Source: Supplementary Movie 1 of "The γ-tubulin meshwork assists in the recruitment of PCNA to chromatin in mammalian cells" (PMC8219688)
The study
The authors use human U2OS osteosarcoma cells and other cultured cells to test whether γ-tubulin, a protein of centrosomes and of thin fibres called γ-strings, has a role in where PCNA is located in the cell.

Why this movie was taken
It follows both proteins together in a living cell during S phase. The cell stably expresses TUBG shRNA, which lowers endogenous γ-tubulin, plus shRNA-resistant GFP-γ-tubulin to replace it. Green is GFP-γ-tubulin; it labels, among other things, the pericentriolar material (PCM) of the centrosome, which the paper says moves around the nuclear envelope. Magenta is the cell cycle chromobody (CCC), an RFP-tagged anti-PCNA nanobody that shows endogenous PCNA in the nucleus. Single merged panel, laser-scanning confocal; each frame is an average-intensity projection of ten planes 0.4 µm apart. Z-stacks were taken every 5 min. No clock or scale bar is printed.

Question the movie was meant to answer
How are the γ-tubulin of the PCM and the nuclear PCNA signal arranged relative to each other over time, and does either change?

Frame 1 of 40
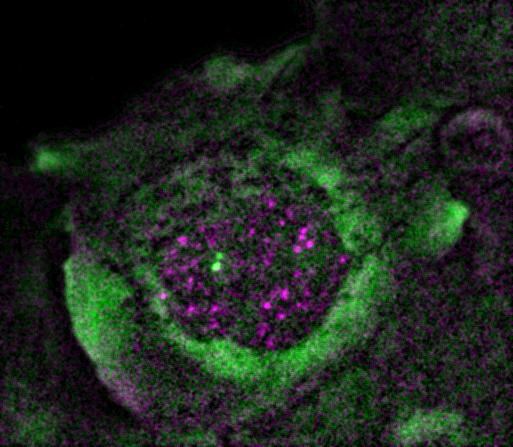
This U2OS cell is copying its DNA, and the movie asks whether γ-tubulin at its centrosome and PCNA in its nucleus keep a spatial relationship as it does so. PCNA is a ring-shaped clamp that encircles DNA and tethers polymerases. Where many forks work together, it concentrates into replication foci, which the chromobody reports here as discrete nuclear puncta. γ-Tubulin nucleates microtubules from the PCM, and a large pool is also cytosolic. Because GFP-γ-tubulin replaces the depleted endogenous protein, the label follows the form the cell largely relies on.

The foci are small, dim and scattered, without the enlarged clusters around nucleoli or the continuous rim of peripheral foci that mark mid and late S in HeLa cells carrying a PCNA chromobody (PMC3447815). Early S is therefore the likelier stage, although one frame cannot settle it. GFP-γ-tubulin fills the cytoplasm and is brightest beside the nucleus, where it outlines a darker nuclear interior. Two adjoining spots, one larger, are probably the PCM of two centrioles or centriole pairs, still close together as expected before mitosis. They overlie the nucleus, most likely resting on its envelope, since the projection merges about 3.6 µm of depth. PCNA foci surround the PCM without obviously coinciding with it, so this frame sets a starting arrangement and shows no interaction.

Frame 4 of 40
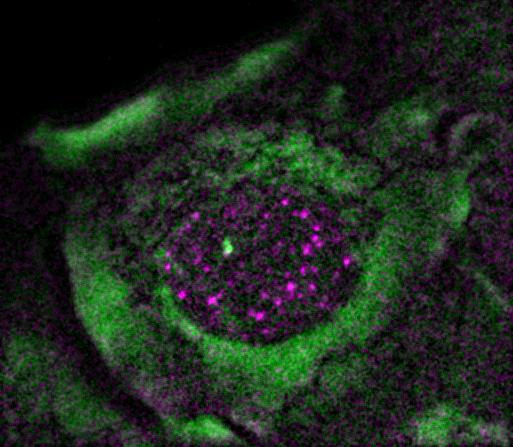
The centrosome and the nucleus both shift toward the free edge during about 15 minutes, at first separately and then together. In the first ten minutes the PCM holds still while the PCNA foci move, then moves while the foci drift slightly back. In the last five, the foci shift toward the edge and turn by roughly 10 degrees, and the PCM goes with them, so it ends nearly where it began relative to the foci. The smaller PCM spot meanwhile separates from the larger one and dims, lies close to it on another side, and ends beside it toward the edge again. The pair stays loosely linked while it turns, probably under dynein and microtubule forces, though tilt flattened by the projection could alter the apparent spacing. The broad pattern of PCNA foci remains recognisable, so replication sites look stable over this interval.

One refinement to the first note: the larger PCM spot also carries some signal in the chromobody channel, about as much as GFP-rich cytoplasm of similar brightness would predict. Bleed-through can explain it, and PCNA at the centrosome need not be invoked.

At the free edge, cytoplasm rich in GFP-γ-tubulin spreads from small patches into a continuous band, probably as the edge ruffles and thickens.

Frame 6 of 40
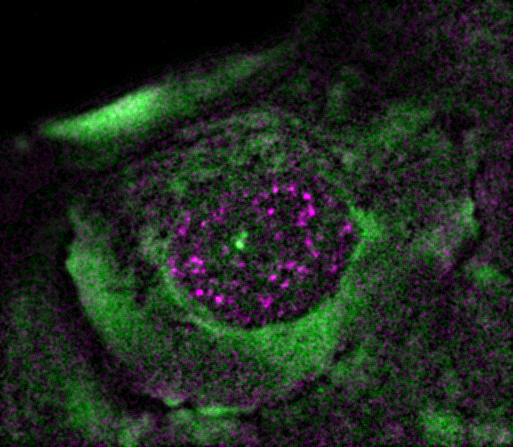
The nucleus probably rotates slightly over these ten minutes, while the centrosome moves partly independently of it. PCNA foci on the far side from the PCM shift toward the free edge, those on the opposite nuclear margin slide along it, and their broad groups persist. Such a coordinated shift suggests that the foci are carried with the chromatin, although five-minute sampling makes individual matches tentative. The PCM instead drifts toward the nuclear centre, and its smaller spot swings round the larger one in the opposite sense. Microtubule and dynein forces on the envelope could drive both movements.

A cluster of PCNA foci becomes prominent on the PCM's side of the nucleus. New origin firing could produce it, but so could chromatin tilting into the imaged depth.

The chromobody signal on the larger PCM spot weakens by the middle time point while GFP-γ-tubulin stays bright there. At all three time points it is no stronger than bleed-through plus ordinary nuclear signal would give, so the fall need not mean that PCNA left the centrosome.

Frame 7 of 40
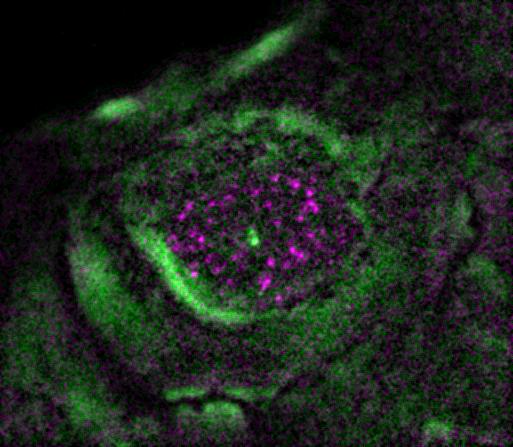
The nucleus shifts toward the free edge over these five minutes while the centrosome slides sideways across it, so the two are not rigidly joined. Most PCNA foci move toward the edge, those on the PCM's side and at the rear more than the cluster on the opposite side. That pattern suits a translation with a slight turn, now in the reverse sense to the preceding rotation, although many single foci cannot be matched. The PCM advances toward the nuclear centre by about a tenth of the nucleus's visible width in nuclear-free terms, mainly along the long axis, and its smaller spot swings slightly around the larger, so the two stay paired.

GFP-γ-tubulin now forms a broad, bright band along the nuclear margin on the PCM's side and a weaker arc on the margin facing the free edge, as the broader cytoplasmic pool beyond the nucleus dims. The protein may be gathering at the envelope, but cytoplasm filling in behind a displaced nucleus would look similar.

Two bright PCNA foci near the band are no longer clear at their former positions. They may have moved, left the imaged depth or finished replicating. PCNA shows no clear recruitment to the PCM.

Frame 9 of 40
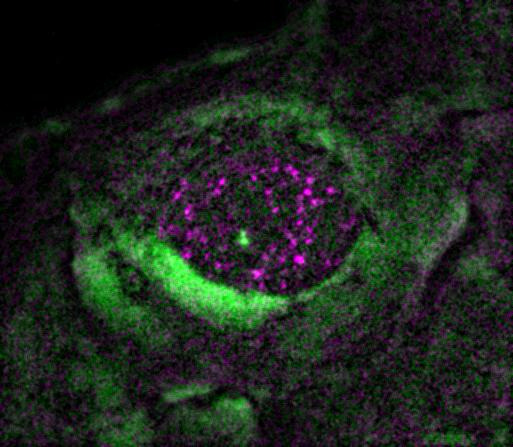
The nucleus keeps moving toward the free edge, carrying its replication sites with it, while the PCM does not follow. PCNA foci on the PCM's earlier flank travel farther toward the edge than those on the opposite flank, which move the same way but less, so a slight turn of about five degrees accompanies the translation. The PCM barely moves at first, then shifts slightly sideways, back toward the flank it came from. The nucleus therefore slides beneath or above it, and the PCM ends farther toward the rear relative to the foci. Its smaller spot only rocks to and fro on the side facing the edge, with little net turn.

GFP-γ-tubulin first brightens along the margin facing the free edge, then dims there as the band away from that edge becomes much broader and brighter. This band is too thick to be envelope alone, so my earlier suggestion of envelope gathering weakens; cytoplasm filling the space behind the advancing nucleus is likelier. The PCNA foci remain distinct, with no clear accumulation beside the band or at the PCM.

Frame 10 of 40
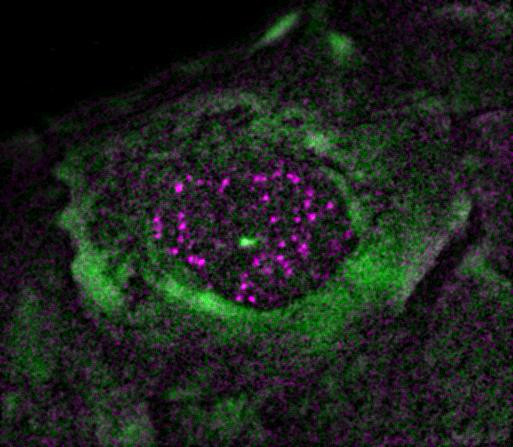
The centrosome reorients sharply without travelling. Its PCM stays almost in place over the nuclear interior, but the smaller spot swings from the side facing the free edge to a flank of the larger one, roughly a quarter turn. Dynein and microtubule forces could twist the pair locally, although tilt flattened by the projection may exaggerate the turn.

PCNA foci remain discrete but change layout. Those on one flank now form short rows near the nuclear margin, and the very bright focus opposite is no longer clear at its former place. Some shifts suit continued nuclear turning, but focus turnover or changing depth could also contribute, and single foci cannot be matched securely. The area around the PCM stays relatively poor in foci, giving no sign of recruitment.

The thick γ-tubulin band dims and narrows as cytoplasm on the adjoining flank brightens. Such rapid redistribution further favours shifting cytoplasm over stable envelope binding. Bright patches near the free edge are probably ruffles.

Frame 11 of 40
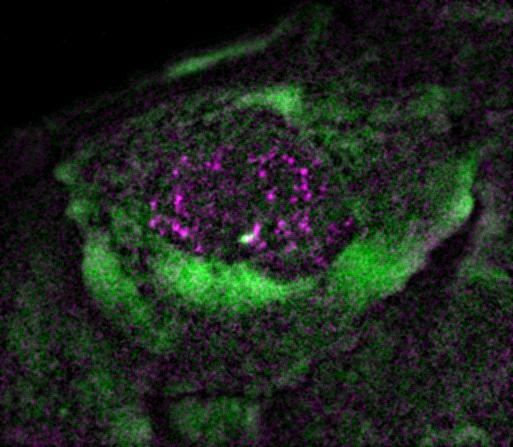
The nucleus moves toward the free edge, bringing PCNA foci up to a centrosome that barely moves. Foci on both flanks shift together in that direction, and the opposite nuclear margin retreats with them, so translation dominates, unlike the turning of the previous five minutes. A short PCNA streak now touches the PCM on the smaller spot's side, and strong chromobody signal overlaps that side, more than bleed-through would give. This is the first clear contact, but a focus previously lying beyond the PCM would reach about this place by moving with the nucleus, so recruitment need not be invoked. Overlap in projection does not prove binding either, as the proteins may lie at different depths across the envelope. The streak and another focus are stretched along the direction of travel, possibly by movement during the stack.

The three foci near the retreating margin are no longer clear, perhaps through tilt or completed replication. Cytoplasm rich in GFP-γ-tubulin thickens and brightens behind the nucleus, supporting displacement of cytoplasm rather than envelope binding.

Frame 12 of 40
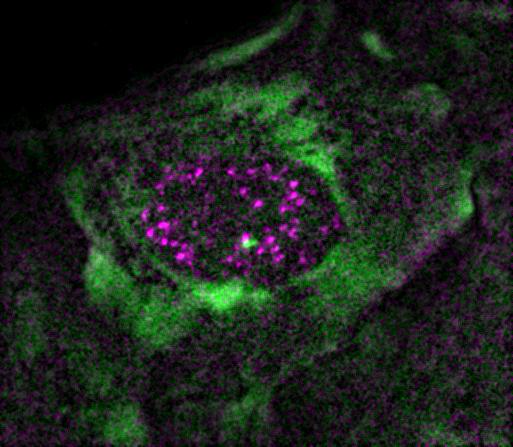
The nucleus reverses its advance, and replication sites slide past a centrosome that again hardly moves. PCNA foci shift back from the free edge and sideways, with those on one flank retreating farther than those on the other, so some rotation probably accompanies the translation. The foci also look rounder and clearer, consistent with the earlier stretching being motion blur.

A PCNA focus still touches the PCM, but on a different side, while the smaller γ-tubulin lobe now extends from the opposite flank with little chromobody signal. If this is the previous streak, it moved roughly as its neighbours did, so passive carriage explains the new arrangement. Contact in two successive frames keeps association possible, but does not demonstrate it.

The thick GFP-γ-tubulin band on the side away from the free edge shrinks to a patch as the nucleus returns, while γ-tubulin brightens along the margin toward the free edge and one flank. Cytoplasm shifting around a moving nucleus remains the simplest explanation.

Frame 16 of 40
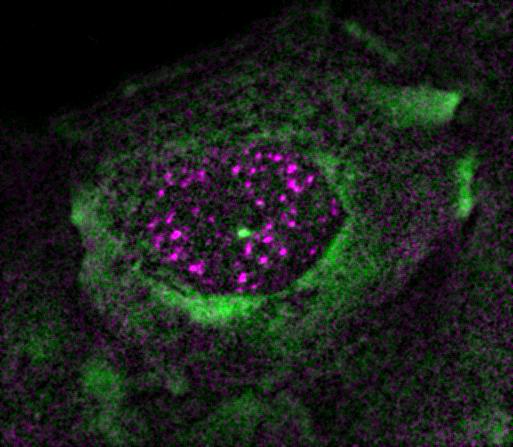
The PCM and a nearby PCNA focus make and break contact over these 20 minutes, arguing against a fixed attachment while leaving brief interactions possible. The focus on the PCM's free-edge side is gone five minutes later. A focus on the opposite side then abuts the γ-tubulin for two time points before a gap reopens. Whether this is the same focus is uncertain. The PCM ends only slightly displaced, but it swings on the way: it first moves toward the free edge, then sideways along the nuclear long axis by about a fifteenth of the nucleus's length in one five-minute step, against the shift of the foci. Its changing neighbours therefore reflect movements of both centrosome and chromatin, and other foci show no general gathering at it.

The nucleus broadens across its short axis, mostly in the first ten minutes. Foci spread toward and away from the free edge, and opposite flanks shift in opposing directions, suggesting modest rotation too. Flattening or tilt under cytoskeletal forces could explain the new outline. Discrete foci persist, so the cell still appears to be in S phase.

GFP-γ-tubulin thins toward the free edge but persists behind the nucleus, ending as a narrower rim along one flank. Envelope association therefore remains possible alongside cytoplasmic displacement.

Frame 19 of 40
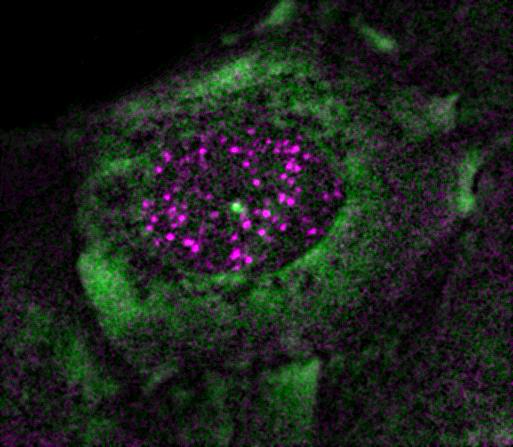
The centrosome travels toward the free edge first, and the nucleus then largely catches up, so the two look loosely coupled. The PCM advances steadily over 15 minutes. PCNA foci move little for the first ten, then shift together in the same direction during the last five, nearly restoring their spacing to the PCM. Dynein pulling on centrosomal microtubules could lead, with the nucleus following through envelope links or separate actomyosin forces. The final shift keeps the foci's broad pattern, so chromatin carries most of them.

The smaller PCM lobe turns from the flank toward the side away from the edge, then merges into a rounder spot carrying more chromobody signal. That overlap could be PCNA above or below, or noise; neighbouring foci stay separate and do not gather.

GFP-γ-tubulin behind the nucleus disperses, concentrates at one rear corner, and finally brightens along the free edge. Since the rear pool fades as the nucleus advances, passive filling behind it cannot explain everything; edge thickening and cell-shape change probably contribute.

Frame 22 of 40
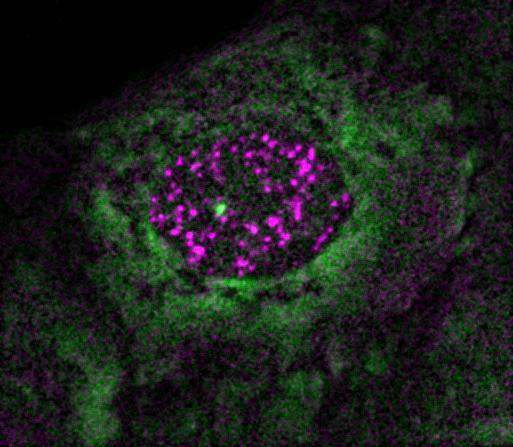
The nucleus gains replication foci during these 15 minutes. Distinct PCNA foci rise by about a fifth, from roughly 63 to 76, and grow brighter while the nucleoplasm between them does not. More origins firing as S phase advances would do this; chromobody accumulation or foci entering the imaged depth could add to it. They group into short chains, including a streak along one margin, through linked replication sites in peripheral chromatin or overlap.

The centrosome and nucleus meanwhile move in opposing directions, again showing that they are only loosely coupled. The PCM slides toward one end of the nucleus, mostly in the first five minutes, then nearly stops. Many foci shift the other way, those nearer the free edge farther than those on the opposite side, so the chromatin probably turns as well as drifts. Unequal microtubule pulling on the PCM, with separate forces on the nucleus, could explain this.

A small PCNA focus abuts the PCM after five minutes, is unclear there at ten, and a focus abuts it again at fifteen. One already lay in the PCM's path, so passing contact explains this better than recruitment.

GFP-γ-tubulin disperses from the rear corner and free edge, probably as thick cytoplasm flattens, while a thin rim sharpens on the rear nuclear margin. Some envelope association therefore remains possible.

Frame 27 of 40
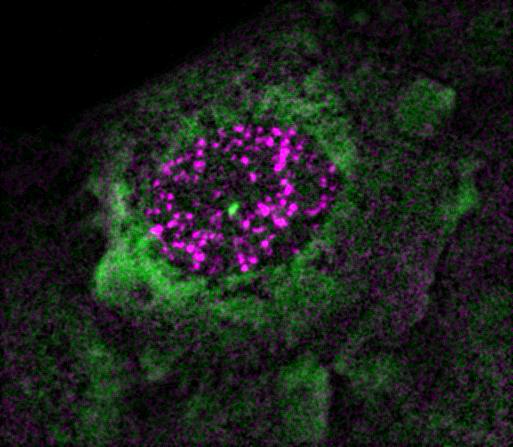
The nucleus rotates modestly over these 25 minutes, carrying a growing set of replication sites, while the PCM comes to lie nearer the nuclear centre. Distinct PCNA foci rise from about 76 to about 90 and brighten, although the nucleoplasm between them stays equally dim, which fits more forks becoming active early in S phase; chromobody build-up could also contribute. Foci on the flank farther from the PCM move toward the free edge, those along the free-edge side slide toward the PCM's end, and those at that end move away from the edge, a turn of about 12 degrees. A curved chain of foci turns largely intact, so its new position reflects chromatin movement. The PCM makes most of its shift in the first five minutes, partly with the nucleus, then barely moves as the nucleus slides back.

The PCM changes from rounded to elongated, probably as the centriole pair tilts. The abutting PCNA focus is lost, and chromobody overlap comes and goes until a focus-poor zone surrounds the γ-tubulin, further weakening stable attachment.

Over the last 15 minutes, GFP-γ-tubulin builds up at a bulging rear corner while the rear rim becomes less distinct. Diffuse chromobody-channel signal also rises along part of that cell edge, favouring thickened cytoplasm over selective γ-tubulin recruitment.

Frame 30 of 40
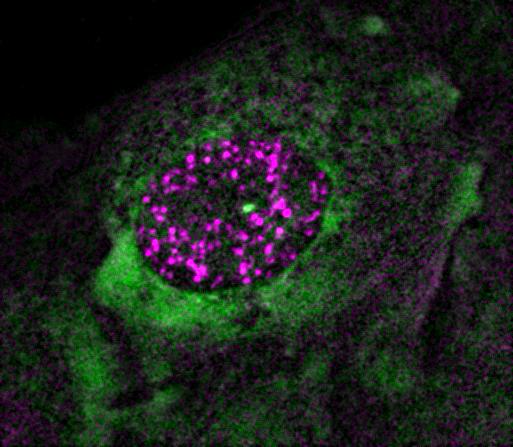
The nucleus and centrosome slide past each other again, so the PCM's new neighbours reflect movement, not PCNA recruitment. Most PCNA foci creep toward the rear margin at a similar pace in all three steps, with an added sideways shift toward the γ-tubulin-rich corner in the first five minutes. Foci on the free-edge side move more sideways than those at the rear, suggesting slight rotation too. The PCM first mainly reorients, then travels the opposite way along the nuclear long axis in the last ten minutes, as if unequal microtubule pulling moves it independently of the nucleus.

This brings the PCM close to a pair of PCNA foci. The pair was already on that side and moved much as its neighbours did, and a gap remains. The chain nearby persists, so these replication sites look stable over 15 minutes and the cell still appears to be in S phase.

The bulging rear cytoplasm becomes a wedge fitted against the nucleus, probably as the nucleus presses into it. GFP-γ-tubulin also outlines the nuclear margin more sharply, with thin arcs at the rear, keeping some envelope association possible; a better-focused margin could look similar.

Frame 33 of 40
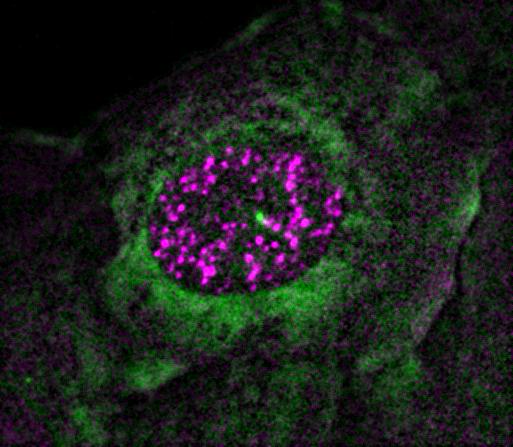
The centrosome again moves first and the nucleus then follows, which supports loose coupling. The PCM shifts along the nuclear long axis, away from the γ-tubulin-rich rear corner, mostly in the first five minutes. Many PCNA foci make most of their shift in that direction over the next ten. Foci on the free-edge side travel farther than the rear cluster, so slight rotation probably accompanies translation. Microtubule pulling on the centrosome could lead through envelope links, or separate forces could act on each.

The PCM stretches and its end overlaps the neighbouring PCNA focus at five minutes, separates by ten, then extends a short tail of mixed signal toward a focus at fifteen. Centriole-pair tilt could create this repeated bridge; a brief association is possible, but no general gathering of PCNA occurs.

The rear GFP-γ-tubulin pool spreads from its corner along the rear margin before most of the nuclear shift, so refilling behind the nucleus cannot explain it; corner retraction or flattening is likelier.

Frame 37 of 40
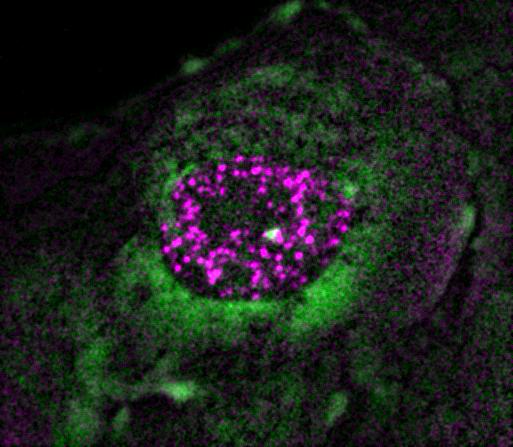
The centrosome and nucleus set off together but in different directions, and the nucleus follows the centrosome away from the free edge only partway. In the first five minutes the PCM moves mainly away from the edge, while PCNA foci slide along the nuclear long axis and turn by about four degrees, so those at the PCM's end move away from the edge and those at the other end slightly toward it. The PCM completes nearly all its shift by ten minutes, then stops. The foci move away from the edge mostly in the last ten minutes, by roughly a third of the PCM's distance. Shared forces with a loose link would fit this as well as a leading centrosome. The nuclear outline also flattens on its free-edge side, perhaps under actomyosin or cytoplasmic pressure.

The PCM, elongated between two flanking PCNA foci at ten minutes, becomes broader and overlaps strong chromobody signal at the last two time points, with a focus against one side. The signal exceeds what bleed-through would give, so brief association is possible. Foci already lay beside the PCM, however, and there is no wider gathering, so convergence in projection remains sufficient.

Rear GFP-γ-tubulin thins centrally into a rim along the nuclear margin and concentrates at the corner on the PCM's side, probably as cytoplasm is squeezed aside, though some envelope association remains possible.

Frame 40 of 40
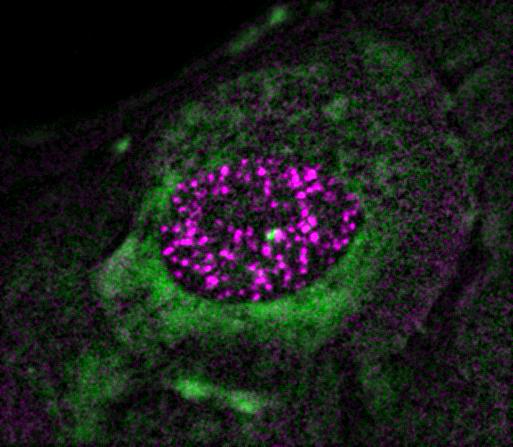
The PCM loses and then regains its overlap with the chromobody signal while barely moving, so the strong contact just before was brief. Five minutes on, γ-tubulin is a compact spot with a narrow focus-poor gap around it. PCNA signal returns on its side facing the nearer end of the nucleus, and by the last time point a bright focus abuts it there. Small chromatin movements or a tilting centriole pair could cause this; a short-lived association remains possible, but projection cannot establish binding. The PCM also projects near the rear margin of a large, focus-poor area ringed by foci, probably a nucleolus, so a short slide is enough to change whether a focus lies beside it.

The nucleus regains a smoother oval as its flattened, notched flank fills out and foci at the PCM's end spread outward, probably as outside pressure relaxes. GFP-γ-tubulin spreads from its corner into a more even rear crescent, consistent with cytoplasm redistributing around it.

Discrete foci persist after about 195 minutes, so the cell still appears to be in S phase. Overall, PCM and PCNA repeatedly change neighbours, without lasting PCNA accumulation at the PCM.

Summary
The cell copies its DNA at PCNA-rich replication foci while its centrosome, marked by GFP-γ-tubulin in the PCM, moves over the nucleus, probably along the envelope. Microtubule and dynein forces probably move and turn the PCM, while chromatin carries the foci as the nucleus shifts, turns and changes shape.

At 0 min, two PCM spots lie over one half of the nucleus among sparse PCNA foci. From about 25 to 40 min the nucleus moves toward the free edge without the PCM, and at 50–55 min it advances and returns past an almost stationary PCM. Around 90 and 160 min the PCM moves first and the nucleus then shifts the same way; from 160 to 180 min it follows only partway. By 195 min the PCM lies just past the nuclear centre beside a bright focus.

Distinct PCNA foci roughly double, from about 45 in the first 45 min to about 90 in the last 45, with the steepest rise at about 85–110 min. They also brighten, while the nucleoplasm between them stays equally dim. Cytoplasmic γ-tubulin shifts from thick bands to a more even, dimmer crescent, partly perhaps through bleaching.

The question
The movie answers this partly. The PCM stays over the nucleus but changes position and neighbours: separate from clear foci at 0 and 40 min (frames 1, 9), touching PCNA at 50–55 min (frames 11, 12), in a focus-poor zone at 130 min (frame 27), and overlapping chromobody signal around 180 min and at 195 min (frames 37, 40). Contacts are brief, with no lasting accumulation at the PCM. After allowing for bleed-through, the PCM carries no more chromobody signal on average than other nuclear places; only the 50 min contact stands out clearly.

PCNA signal does change, rising across the nucleus rather than only near the PCM. Denser foci also make chance contact more likely. The projection cannot separate contact from overlap, γ-strings are not resolved, and one cell without a depletion comparison cannot show that γ-tubulin positions PCNA.

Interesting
First, PCNA foci become denser as well as more numerous, probably as the cell advances through early S phase. In another cell of the study, scattered faint foci likewise fill the nucleus long before peripheral and large clustered foci appear. In HeLa cells, focus number also climbs through early S (PMC3447815). The increase is clear, its cause less so: chromobody accumulation or focus drift could contribute. EdU pulses and full-depth stacks would test this.

Second, the centrosome seems to precede the nucleus in some movements, but the order is only a weak tendency. Across the movie, their steps correlate weakly within the same five minutes and about equally when the nucleus lags by five, but not in the reverse order. The centrosome could pull the nucleus through envelope links, or both could respond to shared forces. Faster 3D imaging with an envelope marker, plus dynein inhibition or LINC-complex disruption, would distinguish these.

Third, the strongest overlaps, at 50 and 175–180 min, arise where foci were already close enough for relative movement to bring them to the PCM. Chance convergence suffices, though a short-lived association across the envelope is not excluded. Imaging both labels in full 3D, with a GFP-only cell to measure bleed-through, would tell.

